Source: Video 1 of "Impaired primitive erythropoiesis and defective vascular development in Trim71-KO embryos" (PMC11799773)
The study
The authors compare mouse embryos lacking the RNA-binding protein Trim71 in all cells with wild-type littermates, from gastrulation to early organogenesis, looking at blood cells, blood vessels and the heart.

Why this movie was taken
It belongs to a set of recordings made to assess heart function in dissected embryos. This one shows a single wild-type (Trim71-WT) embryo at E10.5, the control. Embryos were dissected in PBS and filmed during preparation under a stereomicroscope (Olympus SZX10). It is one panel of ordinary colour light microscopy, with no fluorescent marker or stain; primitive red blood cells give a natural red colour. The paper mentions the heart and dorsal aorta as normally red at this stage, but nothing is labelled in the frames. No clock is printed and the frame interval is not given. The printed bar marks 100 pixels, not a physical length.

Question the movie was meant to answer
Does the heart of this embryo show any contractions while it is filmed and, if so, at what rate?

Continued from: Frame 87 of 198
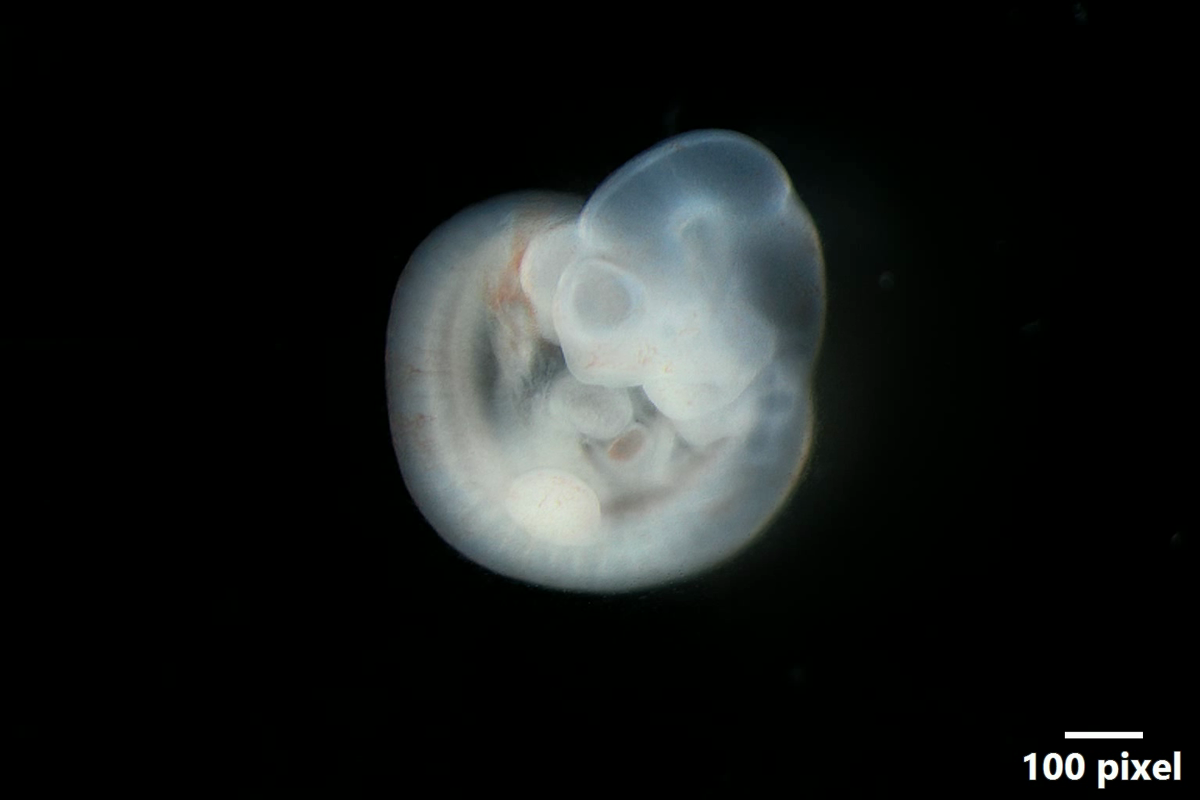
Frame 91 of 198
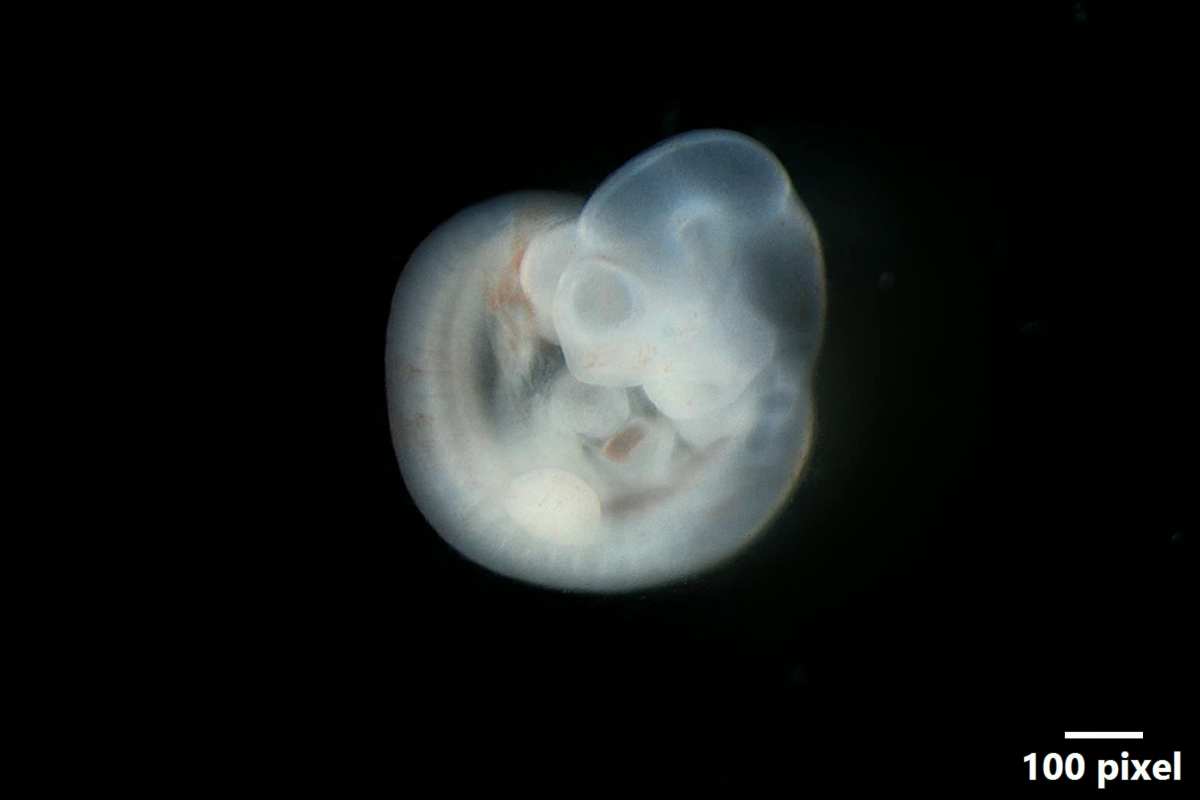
The ventricle now contracts as the atrium relaxes and refills, completing a second beat in the same order as the first. The presumed atrium's small, pale oval of blood starts to lengthen by about frame 89 and is a longer, redder oblong by frame 91, with its upper end still greyer. Over the same frames the ventricle shrinks from a broad oval to a rounder, paler bulge, and most of its greyish interior fades, as expected if muscle closes in on the lumen.

The atrium refills while the ventricle shortens, so ventricular pull on the shared atrioventricular canal may help stretch the atrium and draw in venous blood. Some backflow past the cushions is also possible, and outflow into the aortae is still not visible. The handover takes only a few frames of a cycle lasting roughly 46, so the atrioventricular delay is short compared with the whole cycle. This suggests slow pacemaker firing with conduction preserved, rather than failing conduction between the chambers.

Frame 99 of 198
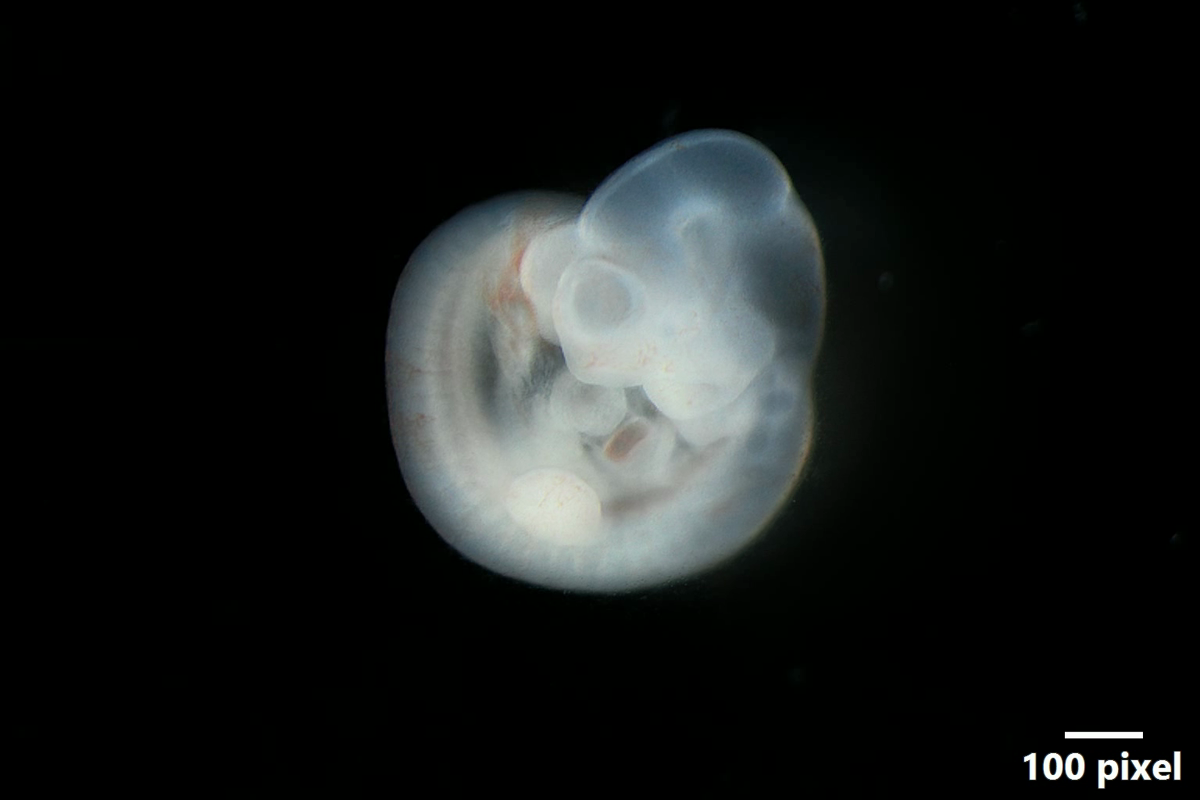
The ventricle finishes its contraction and then stays compact, while the atrium tops up and rests full. Up to about frame 96 the ventricle draws in a little further to a rounder bulge, and the gap between it and the face opens. The presumed atrium's blood pool lengthens and widens slightly by about frame 95. After that, both chambers hold nearly the same shape.

A faint dusky centre also returns to the ventricle, at about the same point in the cycle as at frame 54. It appears while the ventricle is near its narrowest and without added redness. Muscle folding in on itself fits, and leftover blood gathered in a small lumen after incomplete ejection remains possible; clearer image detail could exaggerate the tint. The held shape fits ventricular cardiomyocytes keeping tension until calcium is cleared, but a passive, still unfilled ventricle could look the same. The repeat supports a cycle of roughly 45 frames.

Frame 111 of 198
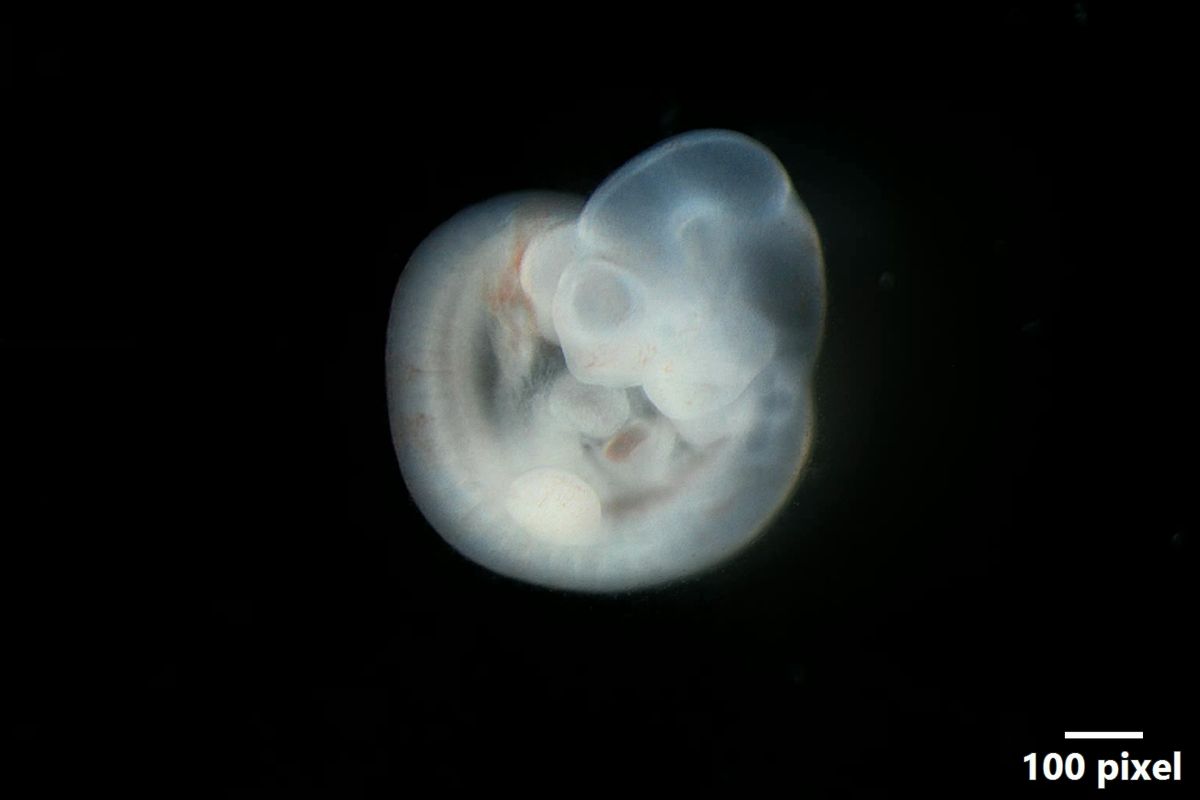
The ventricle now relaxes and probably begins passive filling, ending the compact state it had held since its second contraction. Between about frames 101 and 107 it spreads from a round bulge to a broader oval reaching toward the atrium, and its dusky centre becomes more diffuse. The presumed atrium's blood pool goes from a steep oblong to a slightly shorter, flatter shape, still well filled and greyer at its upper end. Both shapes then nearly hold to frame 111.

As calcium is cleared and cross-bridges detach, the ventricular wall can recoil and draw a little atrial blood through the atrioventricular canal. The atrial pool shrinks by less than a tenth, compared with about 40 per cent in a clear atrial contraction, and it does not round up and pale, so a weak atrial squeeze is less likely.

The same step came near frame 58, again a dozen or so frames after the ventricle contracted. This strengthens the case for contraction held and then released, rather than a slack, unfilled ventricle, and for a fairly steady cycle of about 45 frames, though the rate per second remains unknown.

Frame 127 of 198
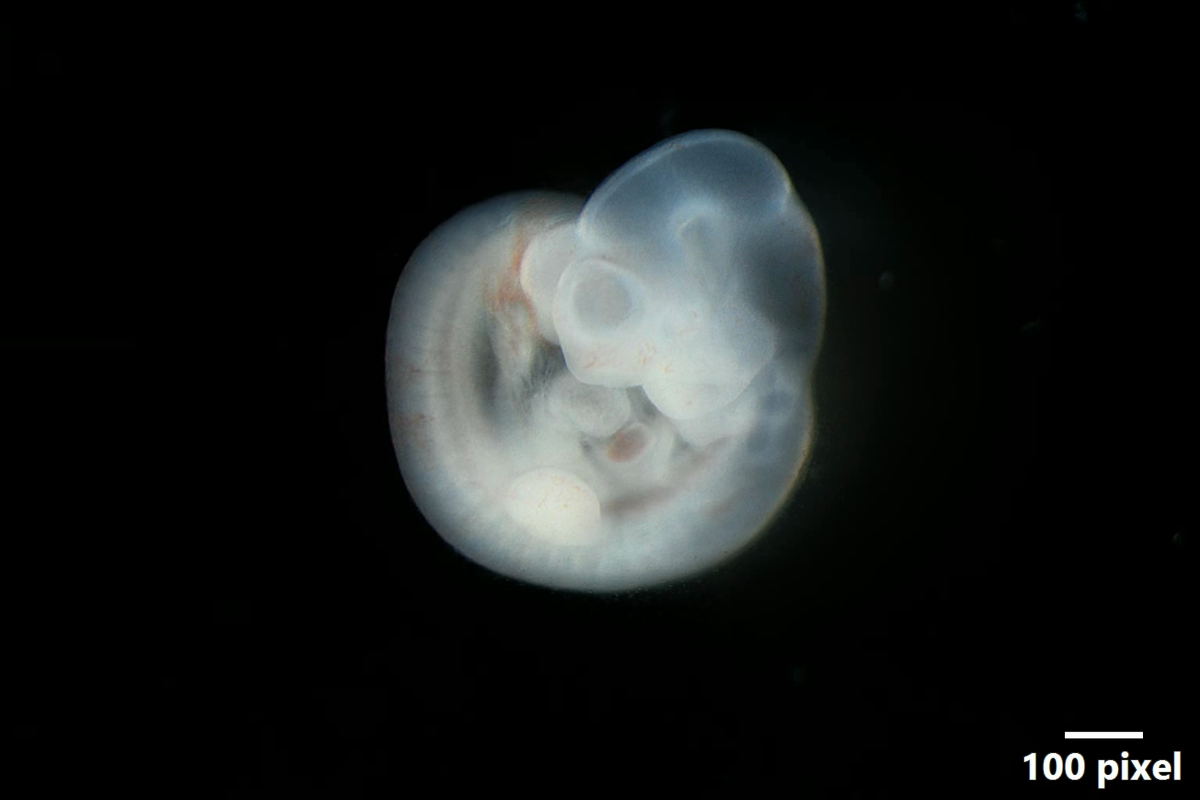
The atrium begins its third contraction, after a long pause in which the relaxed ventricle barely changed and the atrium only slowly topped up. The presumed atrium keeps its tapered blood pool until about frame 124. By frame 127 the pool is a shorter, rounder oval, its lower end drawn in, its greyer upper end now reddened, and a pale rim showing along the upper side. The ventricle stays broad, with perhaps a slight bulge toward the atrium.

Atrial muscle shortening around its blood would pull in the lower end and push erythrocytes into the upper part before much leaves, as at the start of the two earlier squeezes. Onsets near frames 38, 84 and 126 give intervals of about 42 to 46 frames, which fits a slow, fairly steady pacemaker. Emptying is only starting, and ventricular contraction has not yet followed.

The resting atrial pool is paler than before either earlier contraction, while blood keeps spreading beside the caudal body. Blood is probably leaving the heart's circuit faster than the veins return it, though these views do not show the route.

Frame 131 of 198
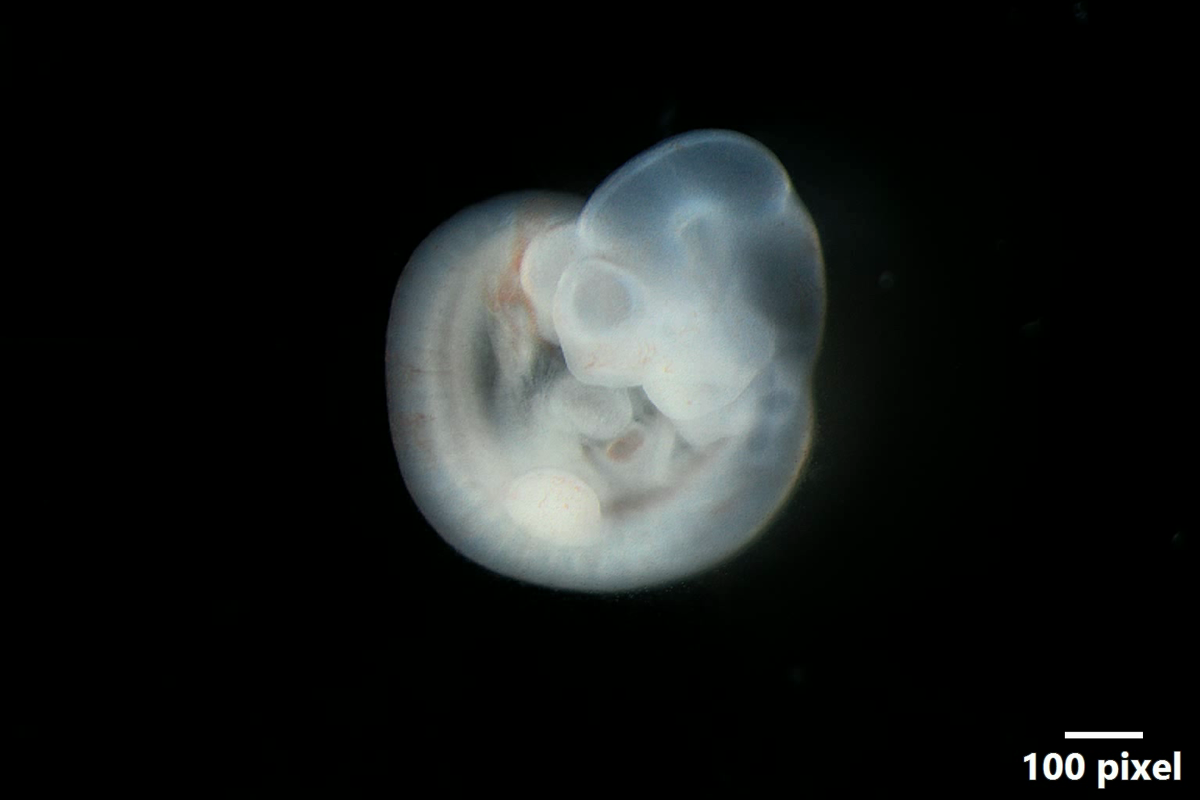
The atrium completes its third emptying and hands blood on to a still relaxed ventricle. The presumed atrium's blood pool slims step by step from frame 127 to about 130, mainly across its short axis, and ends as a narrow, duller oval. The ventricle stays broad and becomes slightly fuller and smoother on the side facing the atrium, as it did during the two earlier squeezes.

Narrowing without much loss of length suggests that shortening cardiomyocytes are drawing the wall inward around the lumen. Some blood remains, so emptying is partial; weak calcium-dependent force in cool PBS could limit it. Backflow into the veins is still possible, although the dusky vessel along the body wall does not visibly swell or darken.

The atrium is at its smallest near frames 41, 87 and 131, so the intervals of about 44 to 46 frames support steady pacemaking. Ventricular contraction has not yet begun visibly.

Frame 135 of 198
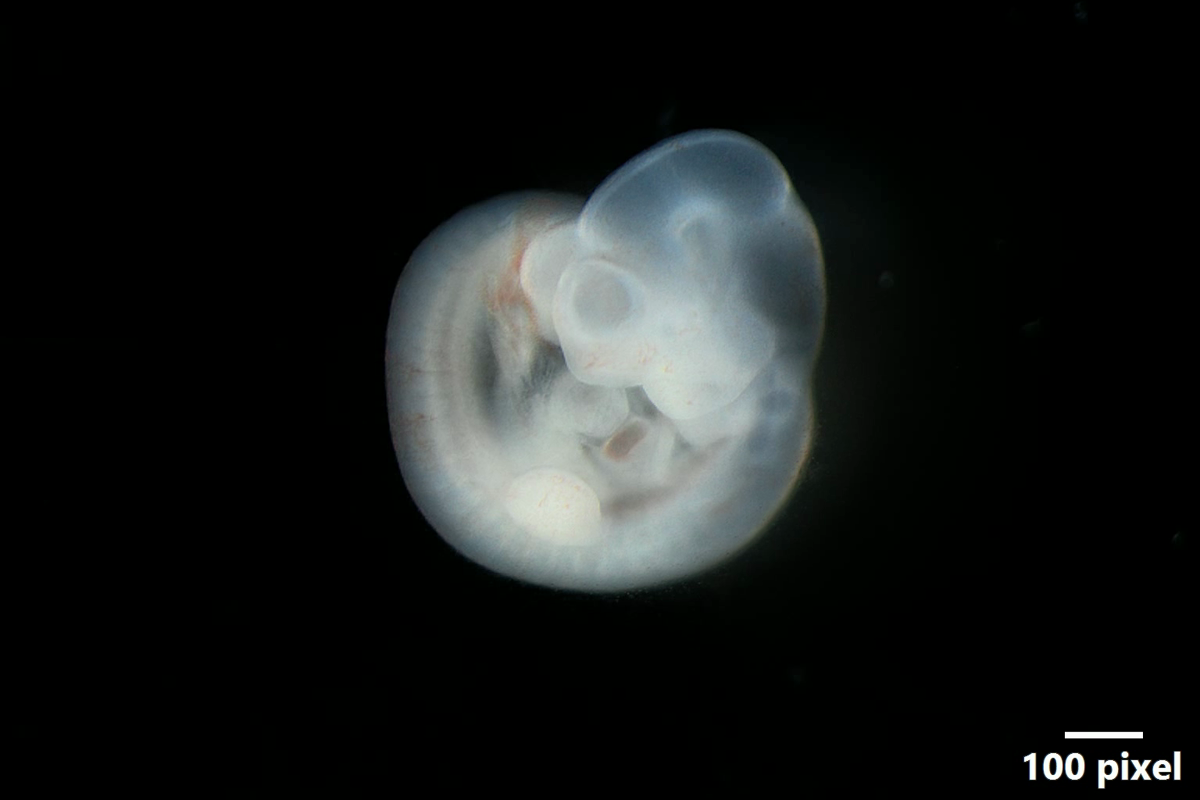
The ventricle contracts for the third time as the atrium relaxes and refills, so each observed atrial contraction has been followed by a ventricular one. From about frame 132 the ventricle draws in from a broad oval to a rounder bulge, opening the gap beside the face. The presumed atrium's blood pool starts to lengthen at nearly the same time and by frame 135 is a longer, redder oblong.

The consistent atrium-to-ventricle order supports reliable atrioventricular conduction. Ventricular shortening starts roughly six frames after the atrial onset, a small part of a 44- to 46-frame cycle. Refilling probably comes mostly from the veins, with some backflow past the cushions possible.

The ventricle's interior pales and its dusky area shrinks as it narrows, the reverse of the slight darkening during the atrial squeeze. Blood leaving the ventricle fits this best, though thickening muscle would also look paler. Ejection into the aortae is still not visible, so contraction is clear but forward output remains inferred.

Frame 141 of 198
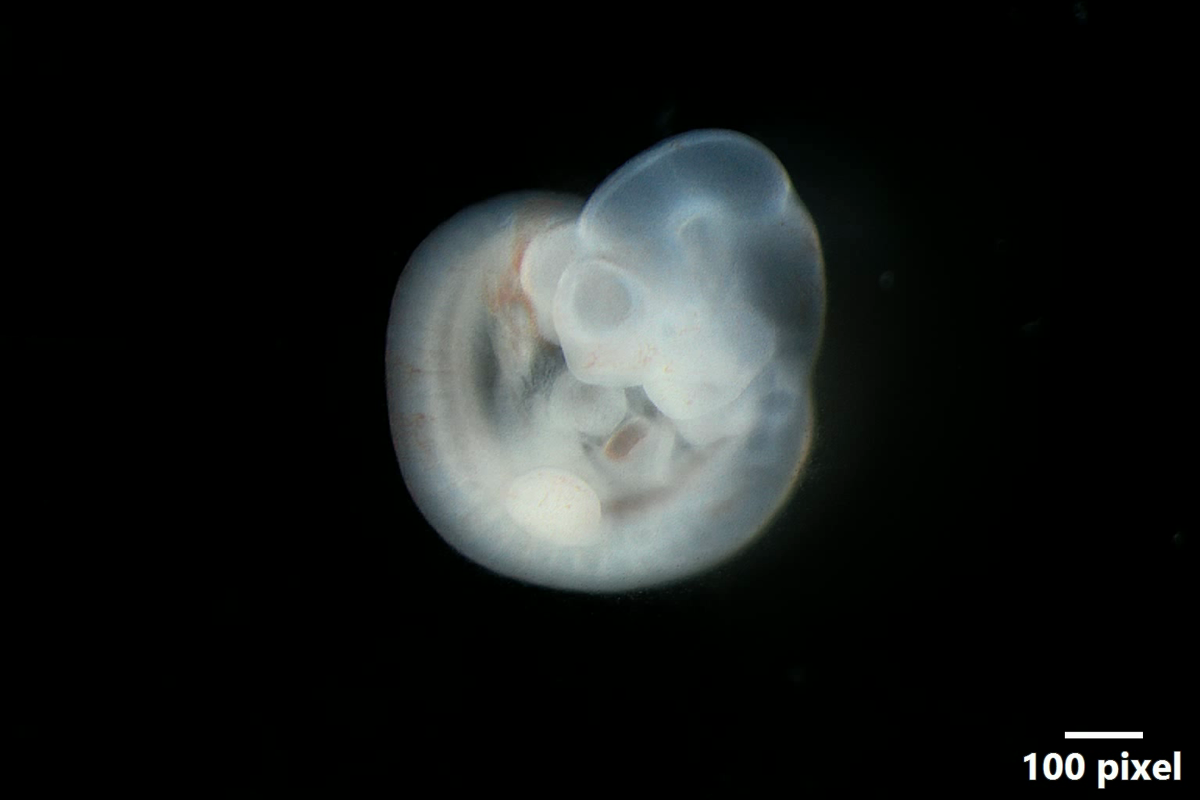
The ventricle finishes its third contraction and then stays compact, while the atrium adds a last little blood and rests nearly full. Over the first frames the ventricle draws in slightly further to a rounder bulge, and the gap between it and the face opens a bit more. The presumed atrium's blood pool lengthens and broadens a little, its upper end still greyer than the rest. After that, both chambers barely change.

Most atrial refilling therefore happened quickly, by frame 135, and only a slow remainder followed, as expected if the relaxed wall is nearing its resting stretch and venous pressure is low. A dusky centre darkens again in the compact ventricle, as it did near frames 54 and 99, once more without added redness. Infolded muscle is as good an explanation as leftover blood in a narrowed lumen. Cardiomyocytes are probably holding tension while calcium is slowly cleared, though the still frames alone cannot show tension. If the pattern repeats, ventricular relaxation should follow within about five to ten frames.

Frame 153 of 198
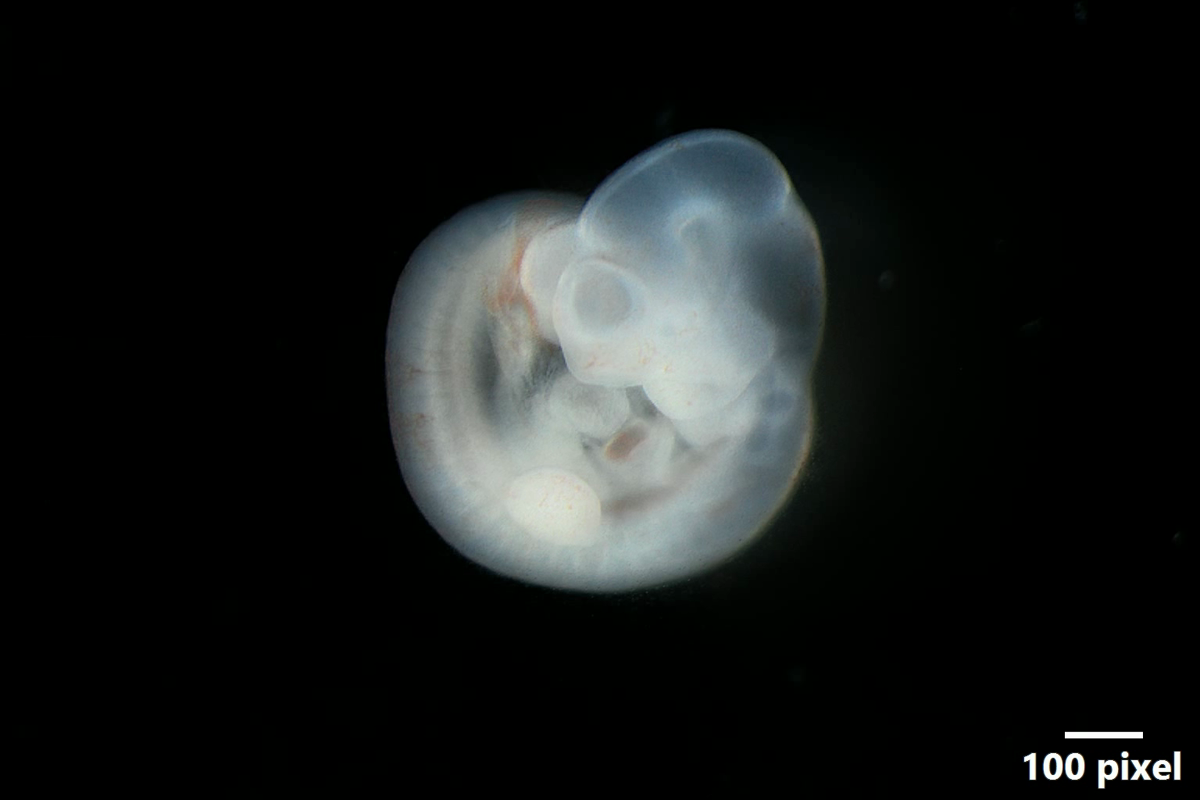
The ventricle relaxes for the third time and probably starts passive filling, as the pattern predicted. It stays compact, with its dusky centre, until about frame 144, then over roughly the next six frames spreads from a round bulge to a broader oval lying closer to the atrium, and its dusky interior becomes more diffuse. The presumed atrium's blood pool goes from a steep oblong to a slightly shorter, flatter, tapered shape and keeps most of its blood. Both then nearly hold.

Recoil of the ventricular wall, as calcium falls and cross-bridges detach, probably draws in a little blood and tugs on the shared canal. An atrial squeeze is unlikely, because the pool neither rounds up nor pales.

Relaxation steps near frames 58, 104 and 147 repeat the roughly 45-frame cycle. The ventricle stays small for about 13 frames, nearly a third of it. Without the frame interval that hold need not be abnormally long: contraction and rest may simply be slowed together.

